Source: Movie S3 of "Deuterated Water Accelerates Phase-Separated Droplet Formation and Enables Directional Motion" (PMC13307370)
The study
A cell-free chemical system. An anionic macrocycle (TAM), an aldehyde-bearing cationic surfactant and benzylamine are mixed in phosphate buffer (pH or pD 11.4); an imine surfactant forms in situ and the mixture can phase-separate into liquid droplets. The authors test how heavy water (D2O) versus light water (H2O) affects the droplets.

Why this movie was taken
Two connected wells hold the same mixture (2.5 mM TAM, 20 mM surfactant, 20 mM benzylamine), a composition able to form droplets in both solvents. Left: H2O sample with hydrophilic methylene blue (blue). Right: D2O sample with hydrophobic Nile red (red), which stains droplets. Laser confocal imaging of the connecting tunnel where the fluids meet; 100 frames, about 3 s apart by the printed clock (0 to 4 min 57 s). Printed scale bar 10 µm.

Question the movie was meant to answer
When the two fluids meet, do the droplets move, with any preferred direction, and does their dye content change?

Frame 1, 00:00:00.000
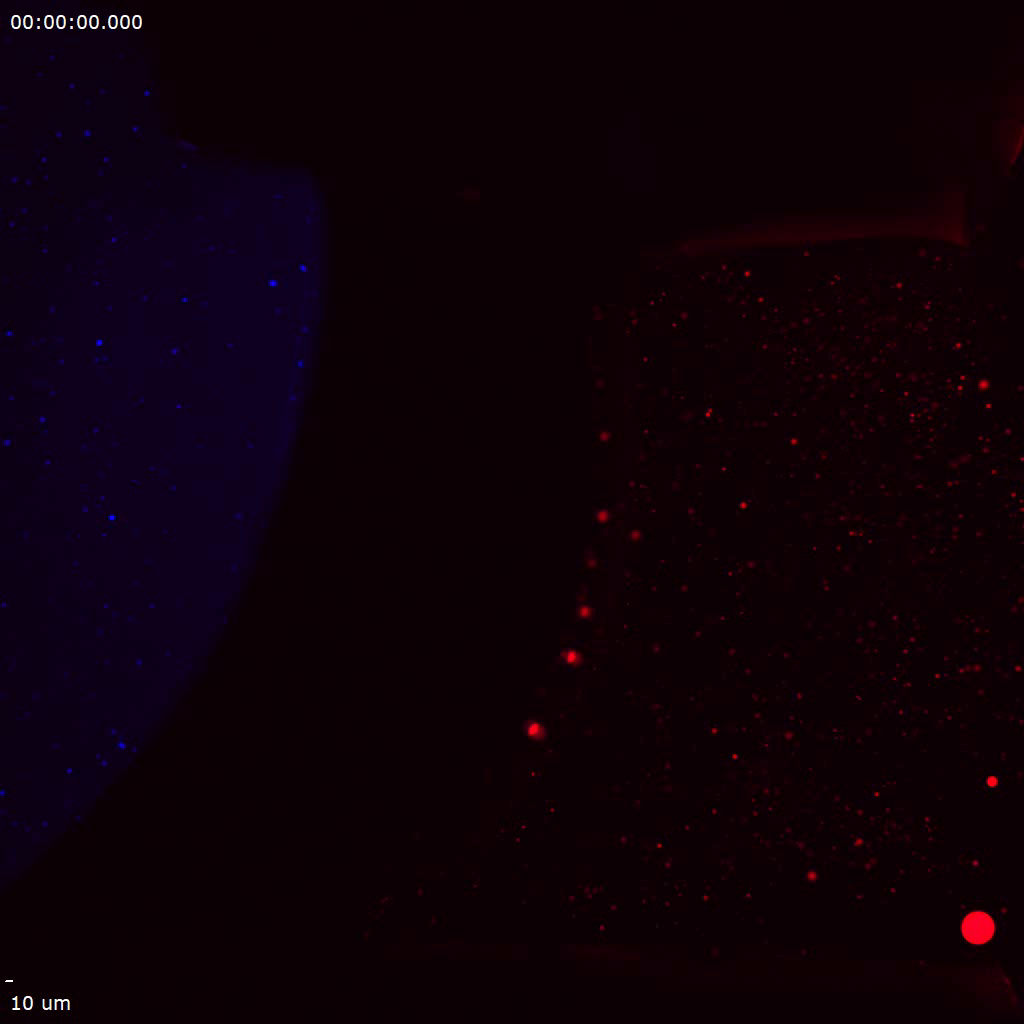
The droplets here assemble from small molecules: benzylamine condenses reversibly with the surfactant's aldehyde, and the resulting cationic imine surfactant associates with the anionic macrocycle TAM. Charge pairing and hydrophobic contacts probably drive these assemblies out of the buffer as a surfactant-rich liquid. Because the composition can form droplets in both waters, contact should mainly impose an H2O/D2O gradient, assuming this is S3 and not the D2O-only control. That gradient could alter droplet composition or interfacial tension and so drive directed movement, although bulk flow when the fluids merge could also carry droplets.

The two samples have not yet met: a wide unlabelled gap, probably air, separates their curved fronts in the tunnel. On the H2O side, methylene blue fills the continuous phase as a diffuse haze, with brighter puncta that are probably droplets taking up some dye. On the D2O side, Nile red is concentrated in many small droplets while the surrounding fluid stays nearly dark, as expected for a hydrophobic dye. One droplet is roughly 45 µm wide, perhaps grown by coalescence, and several bright ones line the front, possibly held at its interface. The brightest D2O droplets also give a faint signal in the methylene blue channel, roughly 10 to 15% of their Nile red signal. With the fluids still apart this is probably bleed-through, and it is the baseline that later dye uptake must exceed. Movement cannot be judged from one frame.

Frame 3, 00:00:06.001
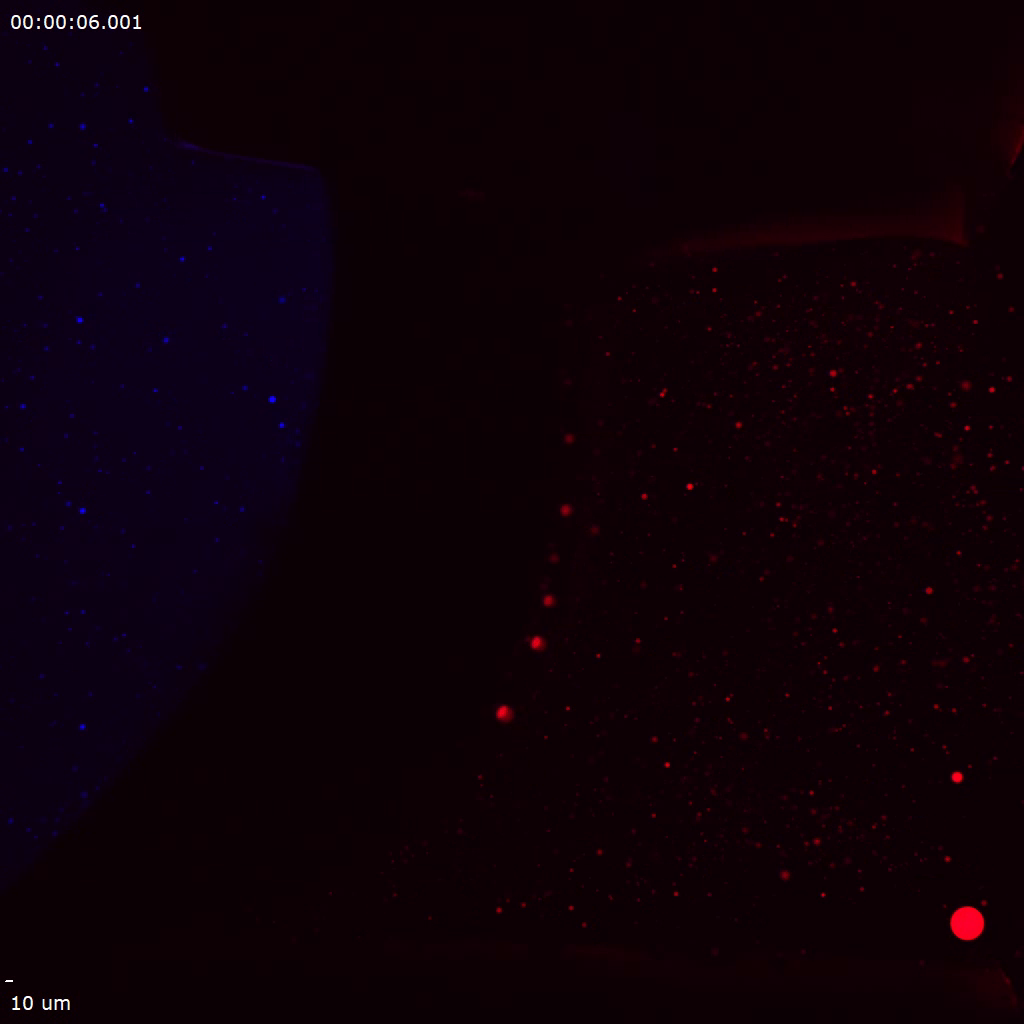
The D2O sample is creeping down the tunnel toward the H2O sample, carrying its droplets with it. The droplets along its front keep their order as they advance about 40 to 50 µm in 6 s, at a fairly steady pace, while the H2O front advances only slightly. An unlabelled gap still separates the samples, so an isotope gradient between touching liquids cannot yet be driving this motion; capillary wetting or a small pressure difference is more likely.

Droplet speed appears to depend on location in the flow. Some small interior droplets travel about 70 µm, outpacing the front, as expected if fluid midway between the tunnel surfaces moves faster than the meniscus. The largest droplet, near the tunnel edge, moves only about 10 to 15 µm, perhaps because it sits in slow fluid or drags on a surface. Methylene blue puncta also shift, but too ambiguously to assign one direction. Neither dye has visibly entered the other sample.

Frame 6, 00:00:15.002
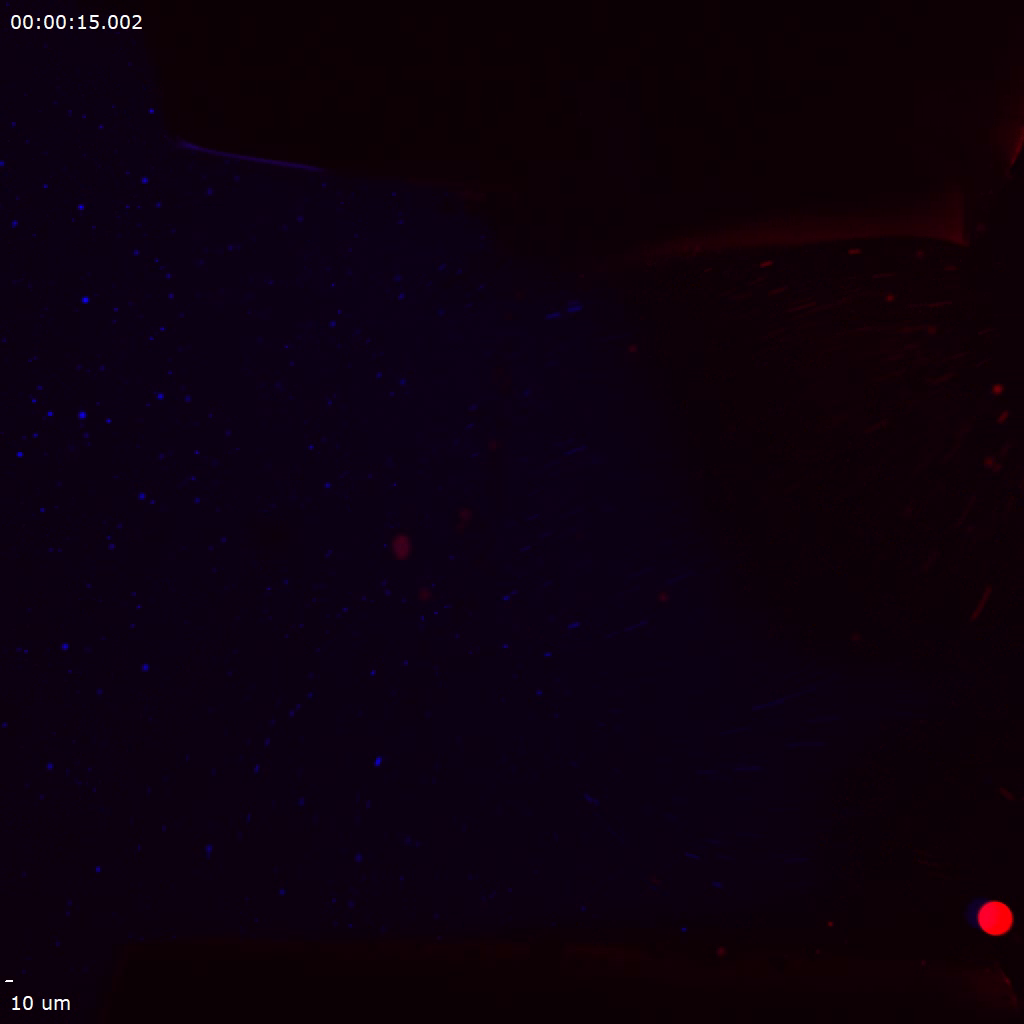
The two samples have joined, and the H2O fluid has surged into the D2O side. The D2O front was still creeping forward at 12 s with the gap open. By 15 s methylene blue's haze spans the former gap and its edge has jumped roughly 200 to 1000 µm, farthest along the tunnel edge near the largest droplet and far beyond what the dye could diffuse in 3 s. Bulk flow must therefore dominate, probably released when the two menisci merged; any isotope-driven contribution cannot be separated.

The largest droplet has been carried about 50 µm back toward the D2O well, yet the surge is probably already rebounding. Its methylene blue-channel image, the bleed-through seen before contact, lies about 17 µm nearer the H2O well than its Nile red image. While droplets were creeping toward the H2O well, their methylene blue-channel images also ran slightly ahead, so that channel is probably scanned second and the droplet was now moving toward the H2O well. Many droplets on both sides are smeared along the flow because they move during the scan. Most Nile red droplets have left the imaged plane, probably swept toward the D2O well, although dissolution is not excluded. A few faint ones remain within the methylene blue fluid, possibly from the old front.

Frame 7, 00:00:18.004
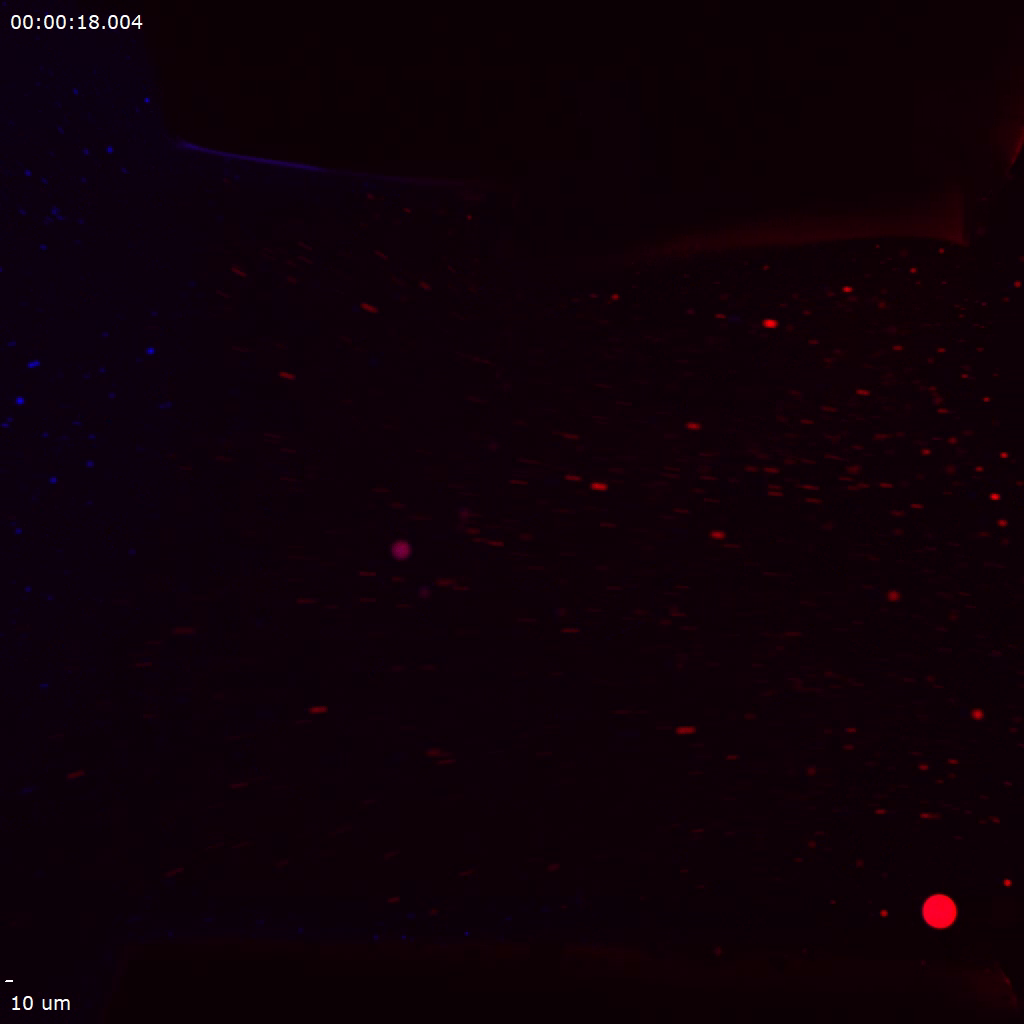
D2O fluid is now sweeping back through the tunnel and pushing the H2O fluid toward its own well, so the surge has fully reversed. The edge of methylene blue's haze retreats by roughly 600 to 800 µm in 3 s in mid-tunnel, while the largest droplet moves about 70 µm the same way. That shared direction points to bulk flow, perhaps as pressures or liquid levels rebalance after the merger, rather than droplets propelling themselves. A few methylene blue puncta linger along the tunnel edge, where fluid is probably slower.

The return of many Nile red droplets supports the idea that they had been swept away, not dissolved. One droplet stays put mid-tunnel, probably stuck to a surface, and now shows both dye signals more strongly. Its methylene blue signal is about half its Nile red signal, several times the 10 to 15% seen in D2O droplets before contact, so it probably took up methylene blue while bathed in H2O fluid. The largest droplet, by contrast, keeps the weak methylene blue-channel signal it had before contact, which is no evidence of uptake.

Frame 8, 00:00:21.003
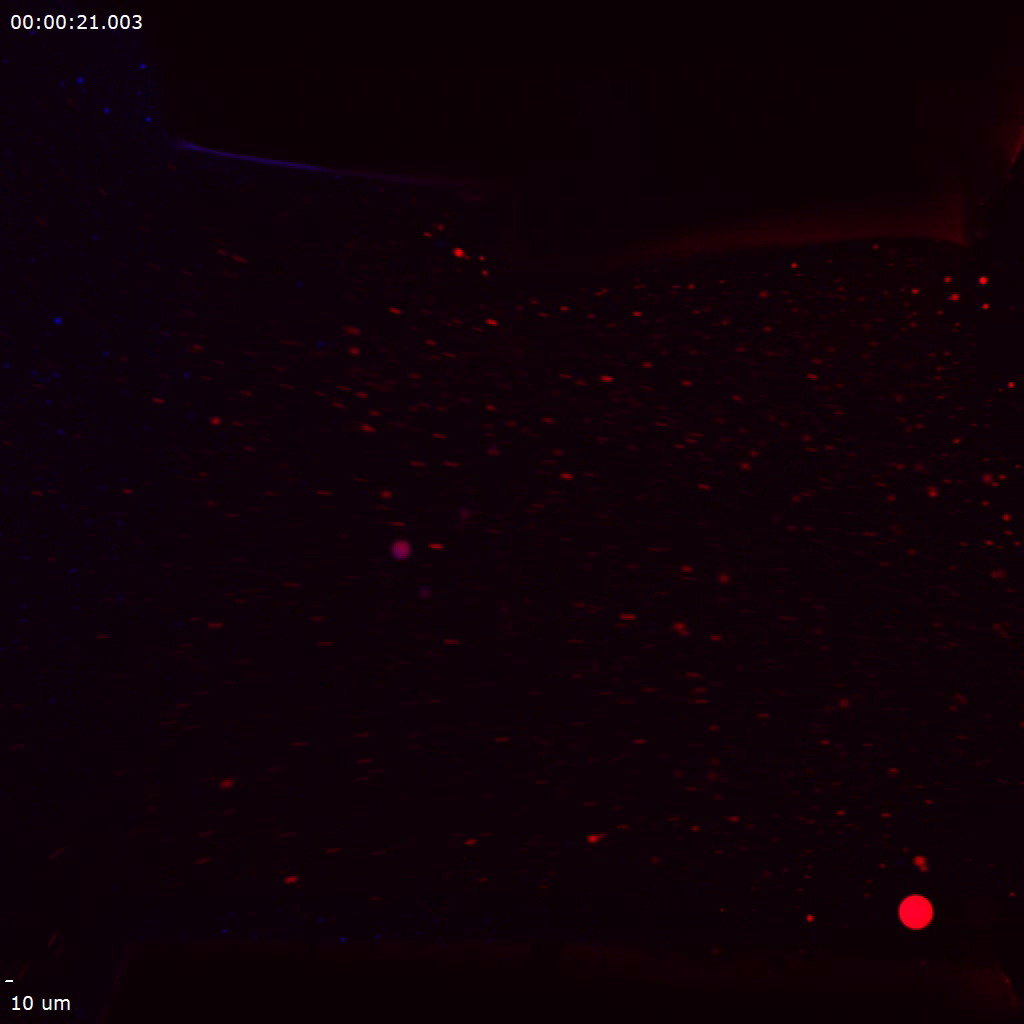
D2O fluid is still flowing toward the H2O well, but the push seems to be weakening. The largest droplet moves only about 30 µm in 3 s, compared with about 70 µm in the previous interval. Incoming fluid brings many more Nile red droplets into the tunnel, while methylene blue's haze and puncta thin out on the H2O side, consistent with displacement and dilution rather than chemical loss.

A small droplet that was just ahead of the largest one appears to advance about 95 µm, roughly three times as far. The big droplet probably drags on a surface or sits in slower fluid, so differences in droplet speed need not reflect an isotope response. Its diameter stays near 45 µm, with no measurable growth or dissolution.

The mid-tunnel droplet and a fainter neighbour remain in place despite the current, strengthening the case for surface attachment. The brighter one keeps both dye signals without an obvious further rise, so progressive methylene blue uptake is not evident here.

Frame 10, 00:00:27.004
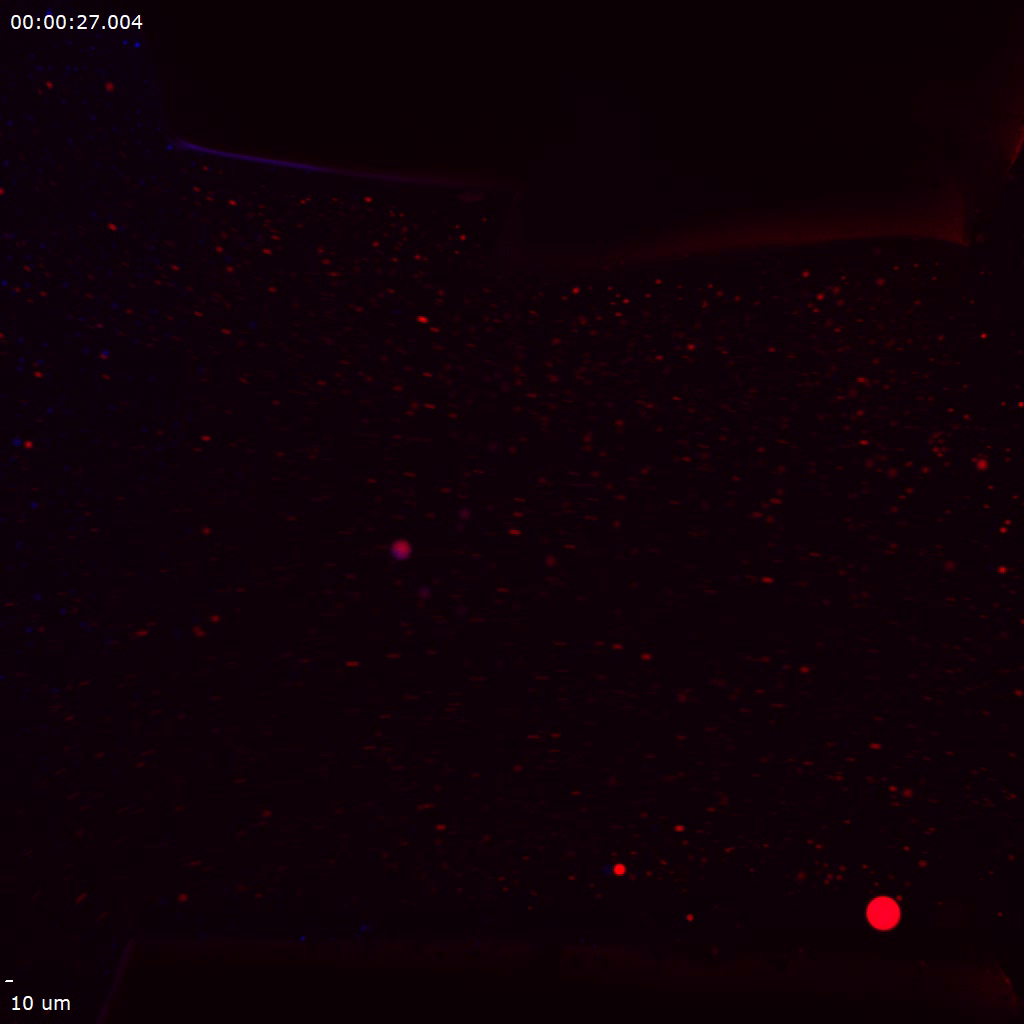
D2O fluid keeps carrying droplets toward the H2O well, but the current is slowing, as expected if the pressure imbalance released at the merger is being used up. The largest droplet moves about 27 µm, then only about 15 µm, in successive 3 s steps, while a small droplet ahead slows only from roughly 80 to 75 µm. Surface drag or slower local fluid may therefore be holding back the big one, which keeps its size.

Nile red droplets now fill the sheltered corner at the tunnel edge and reach the mouth of the H2O well, where they mingle with methylene blue puncta. This mixing brings no clear merging or mass dissolution. A bright D2O-side droplet, probably the one formerly beside the largest, has a faint methylene blue-channel shadow just ahead of it. That fits bleed-through from a moving droplet whose second channel is scanned a moment later. The attached mid-tunnel droplet has begun to exchange dye with the incoming fluid: its methylene blue signal falls by about 12% while its Nile red rises by about 14%. Opposite changes are not what a focus shift would give, so the methylene blue it took up earlier is probably leaching out as Nile red arrives.

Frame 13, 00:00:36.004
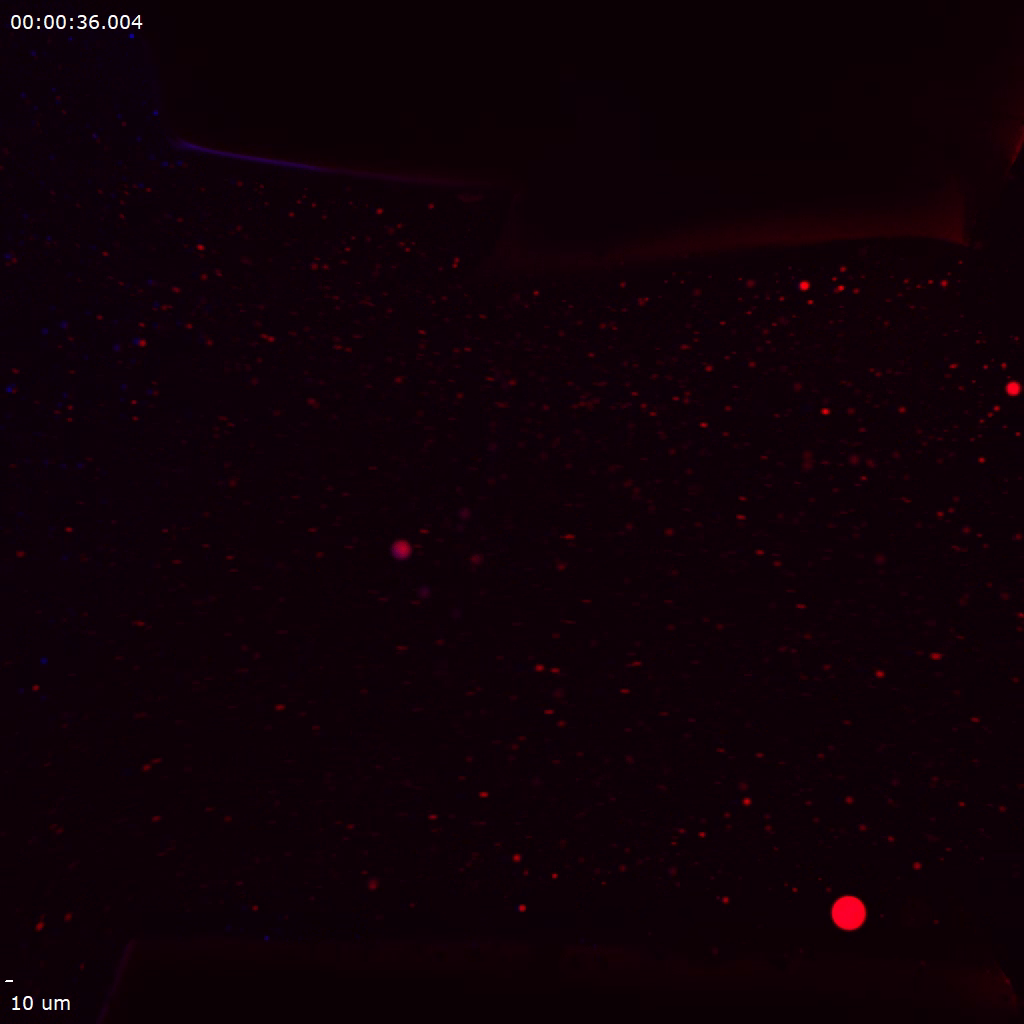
D2O fluid keeps flowing toward the H2O well, but the strong early slowdown has given way to a fairly steady drift. A small droplet ahead of the largest one covers roughly 75, 75 and 70 µm in successive 3 s steps, so the remaining pressure or level difference is probably draining slowly. The largest droplet creeps unevenly, about 10, 20 and 16 µm, with unchanged size. Its earlier slowing was therefore a poor guide to the whole current; intermittent surface drag could explain the unevenness.

The bright D2O-side droplet slows from about 140 to 80 µm per step while becoming blurred and dim. That best fits drift out of the focal plane into slower fluid, though some Nile red loss cannot be excluded. New bright droplets arrive from the D2O well, renewing the supply.

The mid-tunnel droplet stays attached and continues to trade dyes with this fluid: its Nile red signal rises from about 131 to 148 units while methylene blue falls from 53 to 47. Shared direction still favours advection over isotope-driven propulsion.

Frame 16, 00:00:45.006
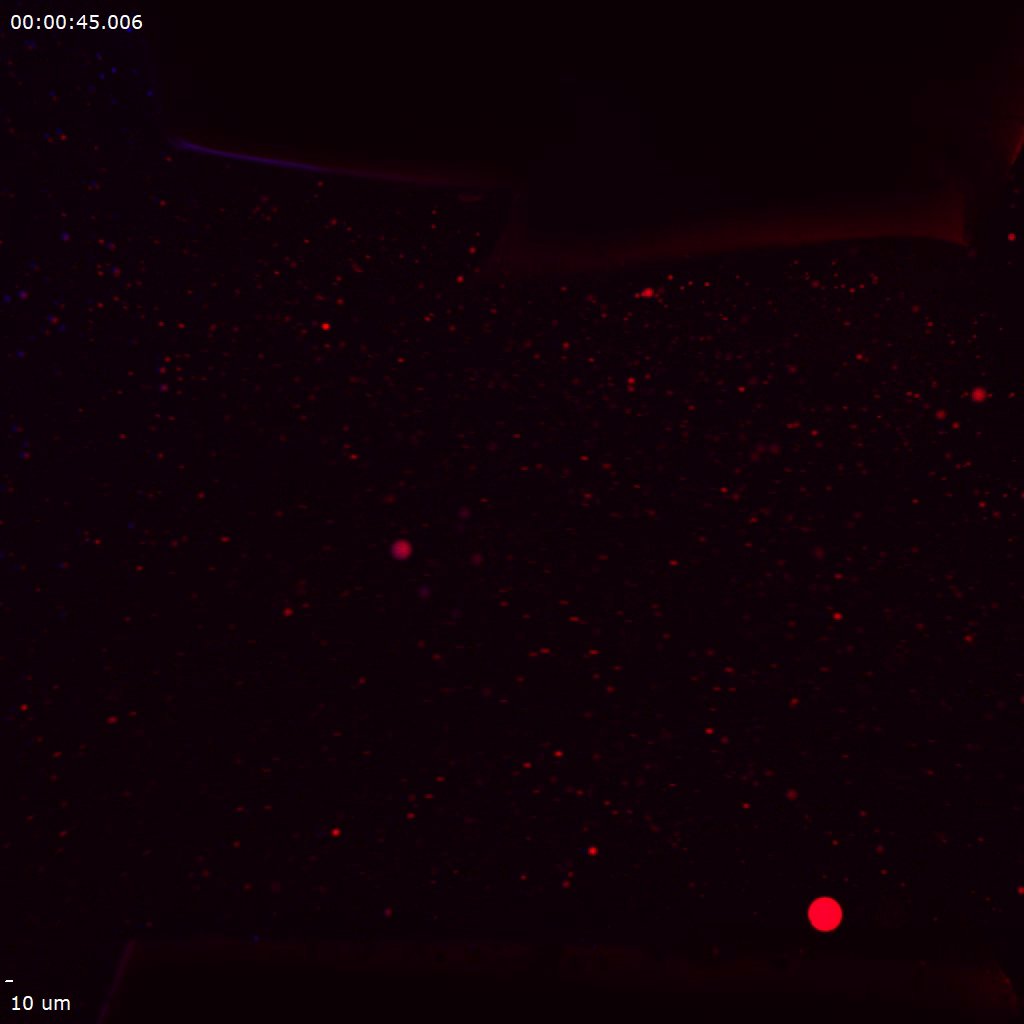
D2O fluid still carries droplets toward the H2O well, and tunnel shape and surfaces appear to set their speeds. A small droplet ahead of the largest keeps a steady pace, about 67 to 70 µm per 3 s, while a brighter one farther from that edge covers about 130 µm. A probable track nearer mid-tunnel slows from about 240 to 195 µm per step and veers toward the corner at the H2O mouth, as expected where a current spreads into a wider space. The largest droplet creeps only 8 to 13 µm per step, its size unchanged. This pattern needs no isotope-driven propulsion.

Some droplets near the H2O well now appear to carry both dyes. Their methylene blue spot is nearly as strong as their Nile red one and sits just ahead in the flow, as expected when one moving droplet is scanned in each channel in turn, and far above the bleed-through of D2O droplets. Which sample they came from, and so which dye crossed over, is unclear. The attached mid-tunnel droplet shows a little less methylene blue than before, while its Nile red has stopped rising, so it may be nearing balance with the incoming fluid.

